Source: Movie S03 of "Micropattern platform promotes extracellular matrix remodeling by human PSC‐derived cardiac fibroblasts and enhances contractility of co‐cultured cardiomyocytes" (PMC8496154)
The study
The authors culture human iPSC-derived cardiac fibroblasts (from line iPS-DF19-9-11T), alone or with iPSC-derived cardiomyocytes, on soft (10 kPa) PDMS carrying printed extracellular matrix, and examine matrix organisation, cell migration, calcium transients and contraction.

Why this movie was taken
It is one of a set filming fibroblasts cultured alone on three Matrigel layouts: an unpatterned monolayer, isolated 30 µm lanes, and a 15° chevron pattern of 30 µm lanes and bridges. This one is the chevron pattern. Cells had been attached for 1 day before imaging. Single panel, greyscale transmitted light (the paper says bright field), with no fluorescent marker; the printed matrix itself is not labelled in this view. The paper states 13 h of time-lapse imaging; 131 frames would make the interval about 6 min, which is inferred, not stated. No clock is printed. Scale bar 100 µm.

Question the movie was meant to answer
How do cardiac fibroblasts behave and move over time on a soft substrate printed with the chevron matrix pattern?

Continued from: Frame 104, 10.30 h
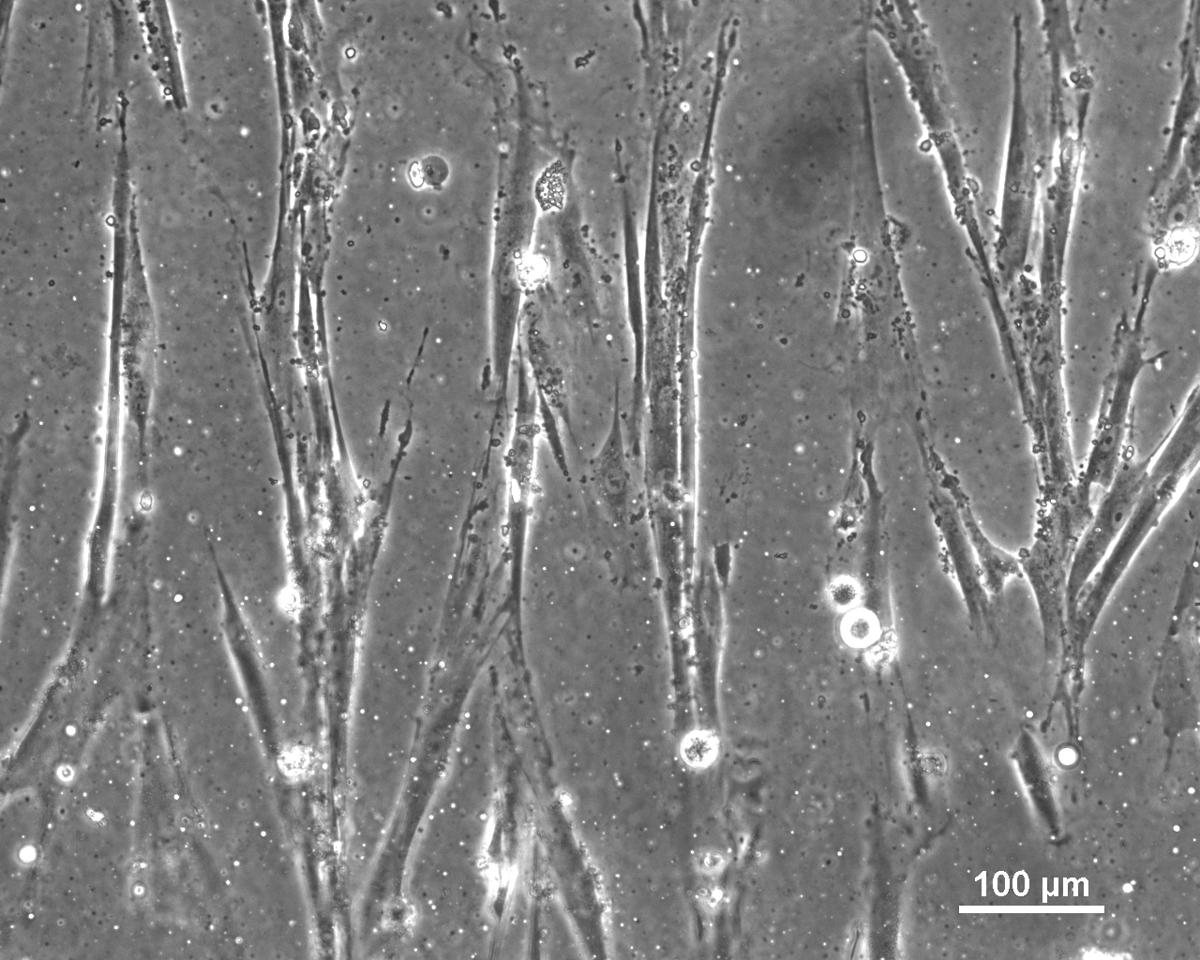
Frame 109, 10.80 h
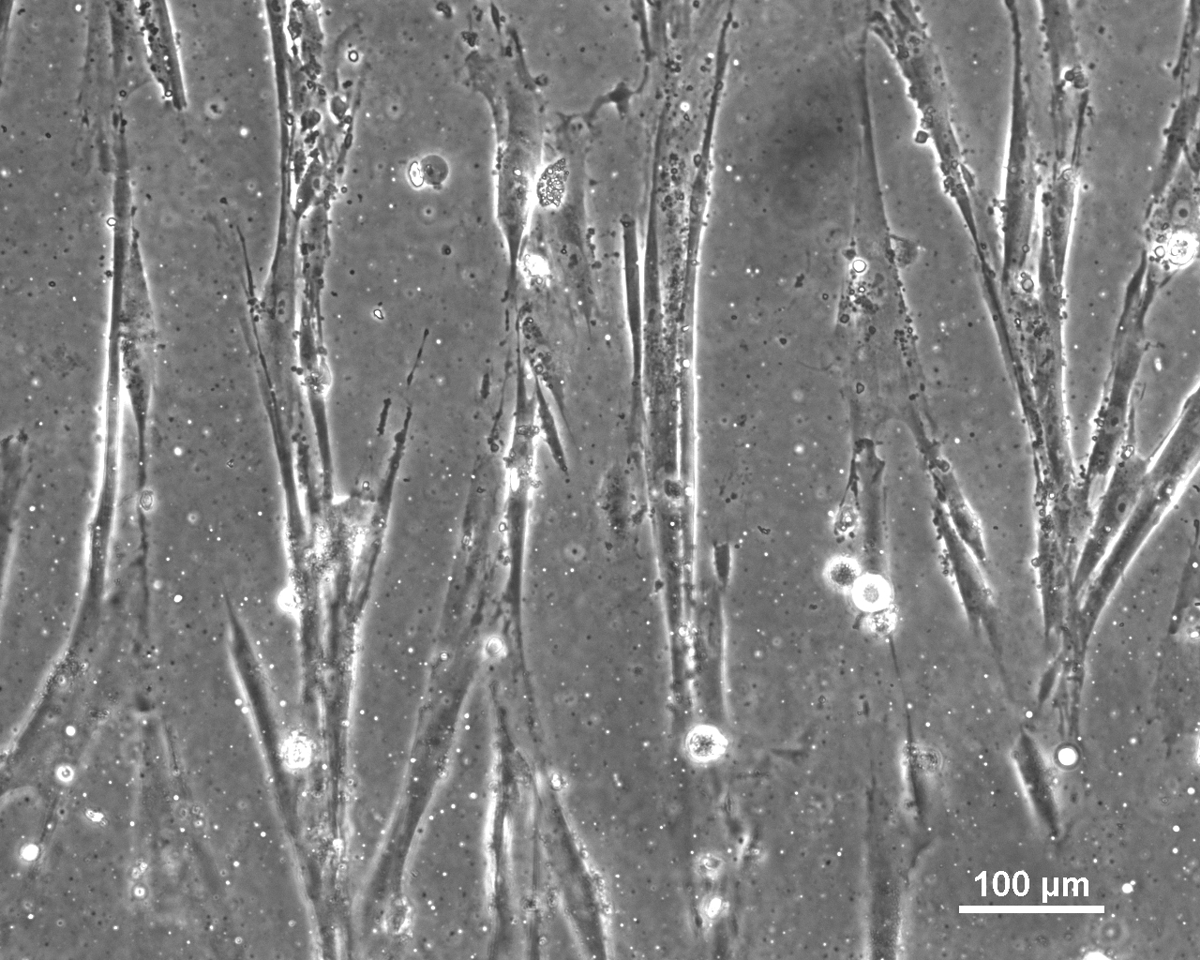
The concave sheet at the rightmost fork gives way, supporting the tension I suggested. It still links the left spindle to the stem at about 10.5 h but is gone by 10.6 h. The spindle is left with two tapered prongs, and the lower one then lengthens by roughly 30 µm. Adhesion on the stem side probably failed under myosin pull, while the spindle's own anchors held.

Above the central fork, a fibroblast in the next bundle sends a branched, ruffling process about 50 µm out across the gap from 10.5 h, and the broad cell above the fork ruffles toward it. Their thin tips meet or nearly meet by 10.8 h, a possible crossing between bundles. The spindle at that bundle's edge draws its own tip back about 50 µm over the same time; whether the two events are linked cannot be told. A flat cell nearby also loses its pointed process late.

The older lobed cell flattens into a slender spindle by 10.6 h, which rules out death, though overlap could still hide a second cell. The two daughters at the central junction remain a bright, lumpy mass. Left of the scale bar, the rebuilt front blunts into two horns while the lower sphere advances another 25 µm.

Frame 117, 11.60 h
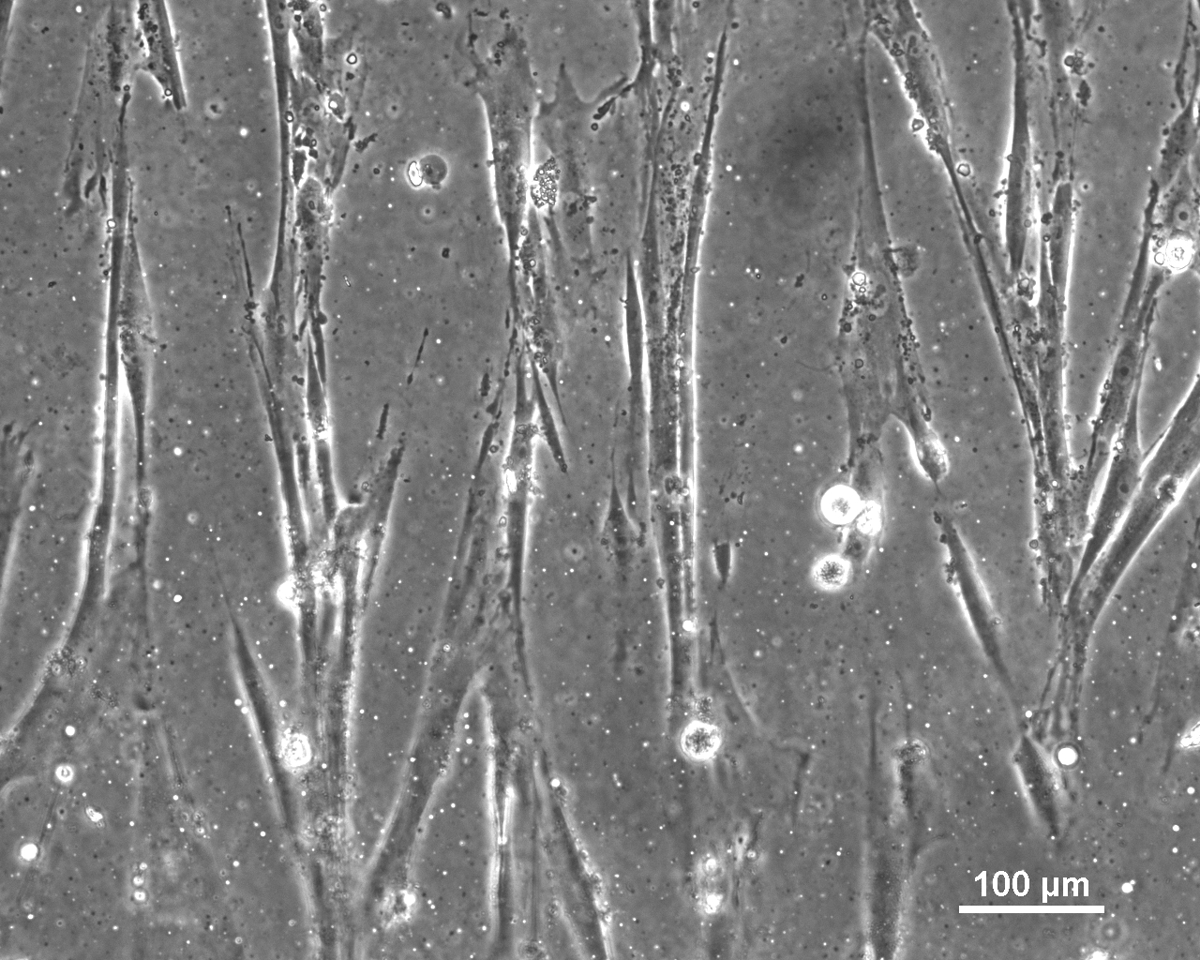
The left spindle at the rightmost fork parts into two units. Its upper prong blunts, becomes phase-bright from about 11.3 h and recoils roughly 65 µm toward the apex. The lower prong stays spread: its thin tip keeps its place close to the cell at the stem and thickens, as if cytoplasm is filling an anchored extension. It is therefore probably a separate fibroblast, not part of one two-pronged cell as I wrote. Myosin pull against failing adhesions would explain the rounded rear.

Left of the scale bar, the fibroblast's rear pulls in: the strand below it is lost, and one sphere advances about 30 µm by 11.1 h, pauses, then jumps about 35 µm in the last 6 min. The other sphere stays behind, so their attachment was not permanent. This start–stop motion fits adhesions holding, then slipping.

Above the central fork, the process from the next bundle touches the broad cell's ruffles at about 10.9 h; the two then part, and the process pulls into a dark, rope-like stub, so the crossing fails. Below, the lumpy mass of daughters loses its halo and flattens between about 11.1 and 11.5 h, as re-adhering cells would.

The fibroblast below the central bundle withdraws its process by 11.1 h, stranding a wedge-shaped fragment. Beside that bundle, a flat granular cell tapers and sends a thin process toward the apex, while the edge spindle's tip retracts another 25 µm.

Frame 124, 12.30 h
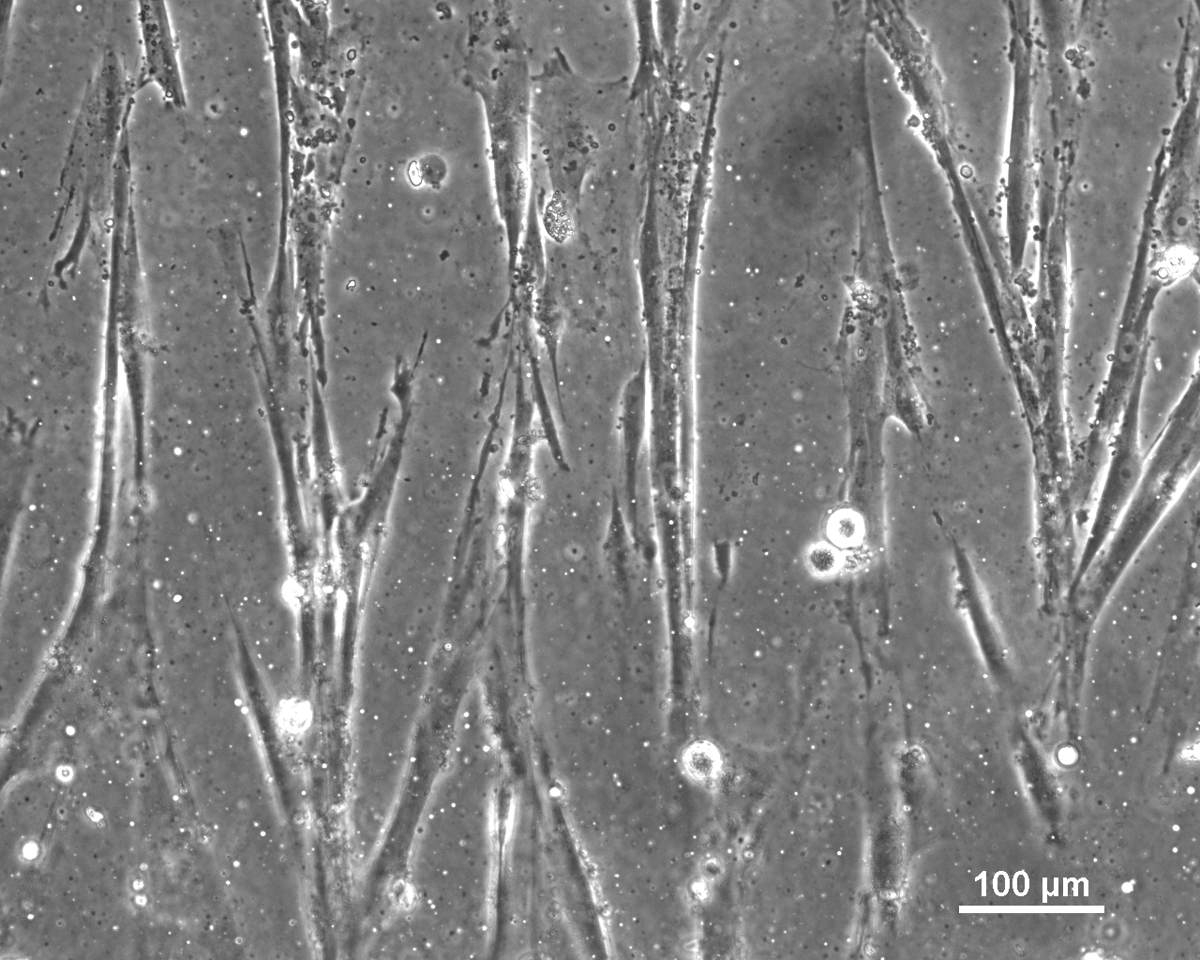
The edge spindle beside the central bundle now releases its apex-side tip. That end turns blunt and phase-bright at 11.7–11.8 h, recoils about 70 µm by 12.0 h and then settles, while its opposite end lengthens. This looks like rear release during crawling, with myosin pull inferred, so contact inhibition is no longer needed to explain its retreat.

Below the same bundle, a flat sheet with a concave edge leaves its upper attachment between 11.7 and 12.0 h and draws down roughly 70 µm. It strands a thin remnant in line with the earlier wedge, a second tear along one track.

In the fork to the left, the right spindle regrows about 45 µm and meets its old strand by about 12.1 h, so that strand probably marks usable footing.

Left of the scale bar, the spheres close together as a thin process below them links the fibroblast to its follower again; ownership is unclear. At the rightmost fork, the recoiled cell shortens another 20–25 µm, then loses its bright end and flattens, suggesting re-adhesion.

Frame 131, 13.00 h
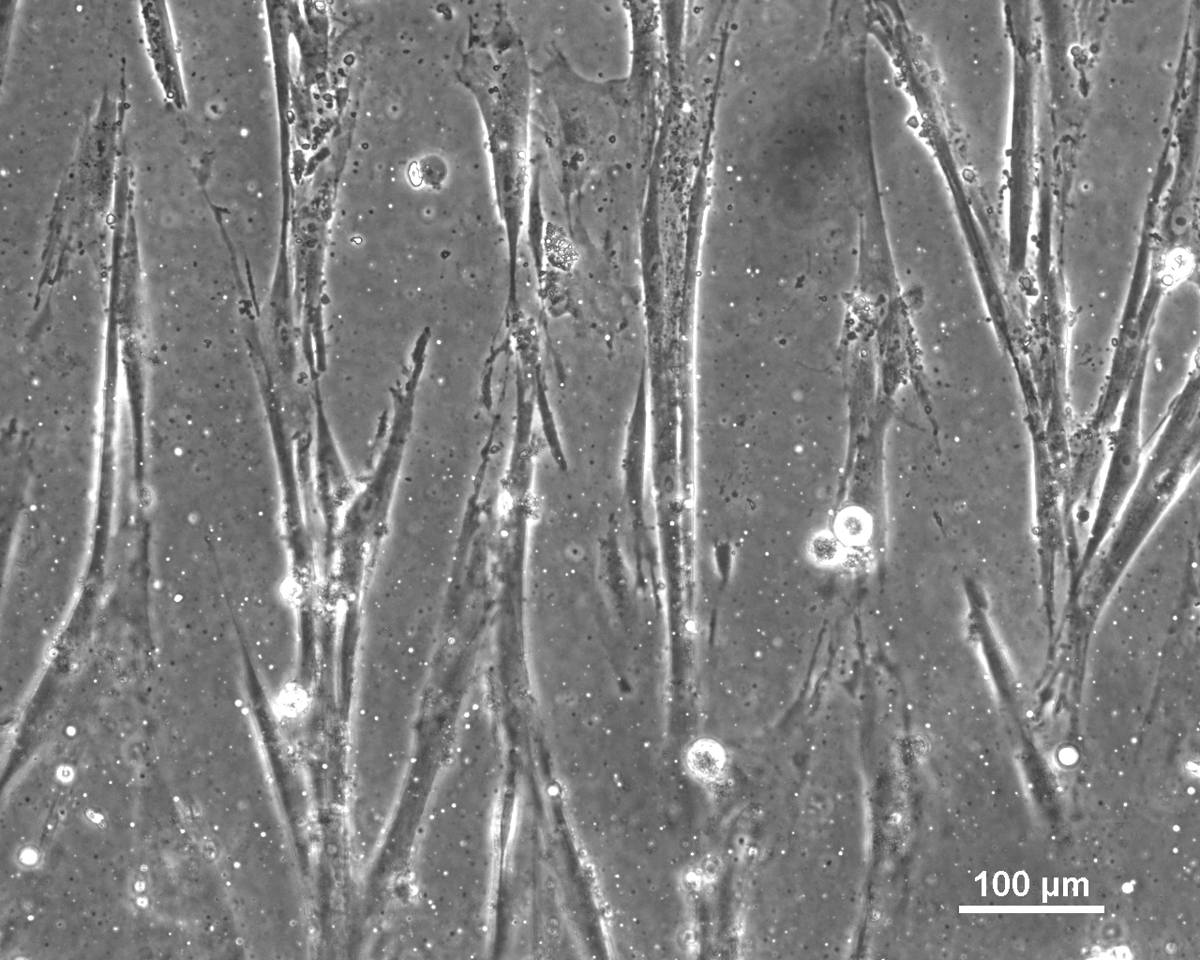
The fork left of the central one rebuilds much of its earlier reach. The right spindle fills in along its old strand, and its thick, dark tip ends where the strand did, about 35 µm farther on; this strengthens the case that remnants mark usable footing. On the left, a thin process bridges most of the gap to the end-to-end neighbour lost at 6.2 h, though which cell sent it is unclear.

At the rightmost fork, the two separated fibroblasts behave differently. The recoiled one stays back and spreads thin, beaded processes from its flattened end. The spindle below it takes a step the other way: its apex-side tip pulls in about 45 µm, stranding a speck where it had been anchored, while its lower end advances until it meets the cell at the stem again by 12.9 h. That is protrusion at one end and release at the other in a cell keeping its axis, so no reversal of polarity is needed.

Left of the scale bar, the follower loses its thin link and sends a branch obliquely, while the spheres barely move.

Over 13 h, cells mostly shuttle along existing axes, with repeated failed footholds and few resolved crossings.

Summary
Human cardiac fibroblasts on this soft, patterned substrate behave as tensioned, adherent spindles: tips probe quickly, while bodies move only when rear adhesions let go. Actin-driven protrusion, integrin adhesion and myosin pull are the known machinery, inferred here. Cells are already aligned at 0 h and equally so at 13.0 h. The central fibroblast advances more than 100 µm by 1.4 h and about 90 µm more by 2.6 h, though overlapping cells blur ownership. Many footholds fail: both spindles in the fork left of centre retract between about 6.2 and 7.4 h, and the right one then regrows along its stranded remnant by 13.0 h. Left of the scale bar, a fibroblast enters by about 6.6–7.4 h, then repeatedly gains and loses its front while attached spheres shift in steps. At the rightmost fork, a concave sheet breaks by 10.6 h and two neighbours move apart by 11.6 h. The cells also proliferate: divisions are probable at 7.0–7.6 h and clear at 9.1–9.2 h and 9.9–10.0 h.

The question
The movie largely answers how the cells behave. The fibroblasts stay elongated and move mainly back and forth along existing axes, in short advances broken by retraction and rear release; the 0, 3.50, 8.10, 10.30 and 13.00 h frames show alignment and V-shaped arrangements persisting while individual cells change places. Net travel differs widely between cells, and attempted crossings between bundles mostly fail. The companion movies suggest the pattern matters. On a scale where 1 is perfect alignment, edges here score about 0.9 throughout, against 0.99 on isolated lanes and 0.3 or less on unpatterned Matrigel. About 40% of edges here lie 7.5–22.5° off the main axis, against about 8–10% on lanes, as 15° bridges would produce. Each layout is one field, and the matrix is unlabelled, so single excursions cannot be placed on a lane, on a bridge or off the pattern. Cells were also aligned before filming, so the movie shows maintenance of alignment, not its origin.

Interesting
First, a torn remnant may mark reusable footing. The right spindle left of centre strands strips at 7.4 and 8.6 h, regrows beside them by 10.3 h and ends where the older strip did by 13.0 h. In the leftmost group, a tail snaps at 0.8 h and regrows to its fragment by 1.4 h. Printed matrix could explain this, but so could residue: epithelial cells on printed lines deposit fibronectin and laminin footprints that later guide them (PMC8257581). Labelling Matrigel and newly made fibronectin, with live membrane dye, would separate them.

Second, rounding has more than one meaning. Three cells that became smooth spheres show two bodies afterwards, about half an hour to one and a half hours later. One rounds by about 4 h, blebs from 8.4 h and respreads by 10.6 h with no resolved division. Adhesion loss alone can round a cell by a path resembling mitosis (PMC10165398), and delayed mitotic exit would also fit. A histone reporter and mild myosin inhibition would test this.

Third, fibroblasts carry passengers. Two phase-bright spheres left of the scale bar move with one migrating cell in jumps of up to 35 µm within 6 min, separated by pauses. Such jumps may report sudden slips of its rear adhesions, but this is one cell. Live imaging of a paxillin reporter with traction force would test it.

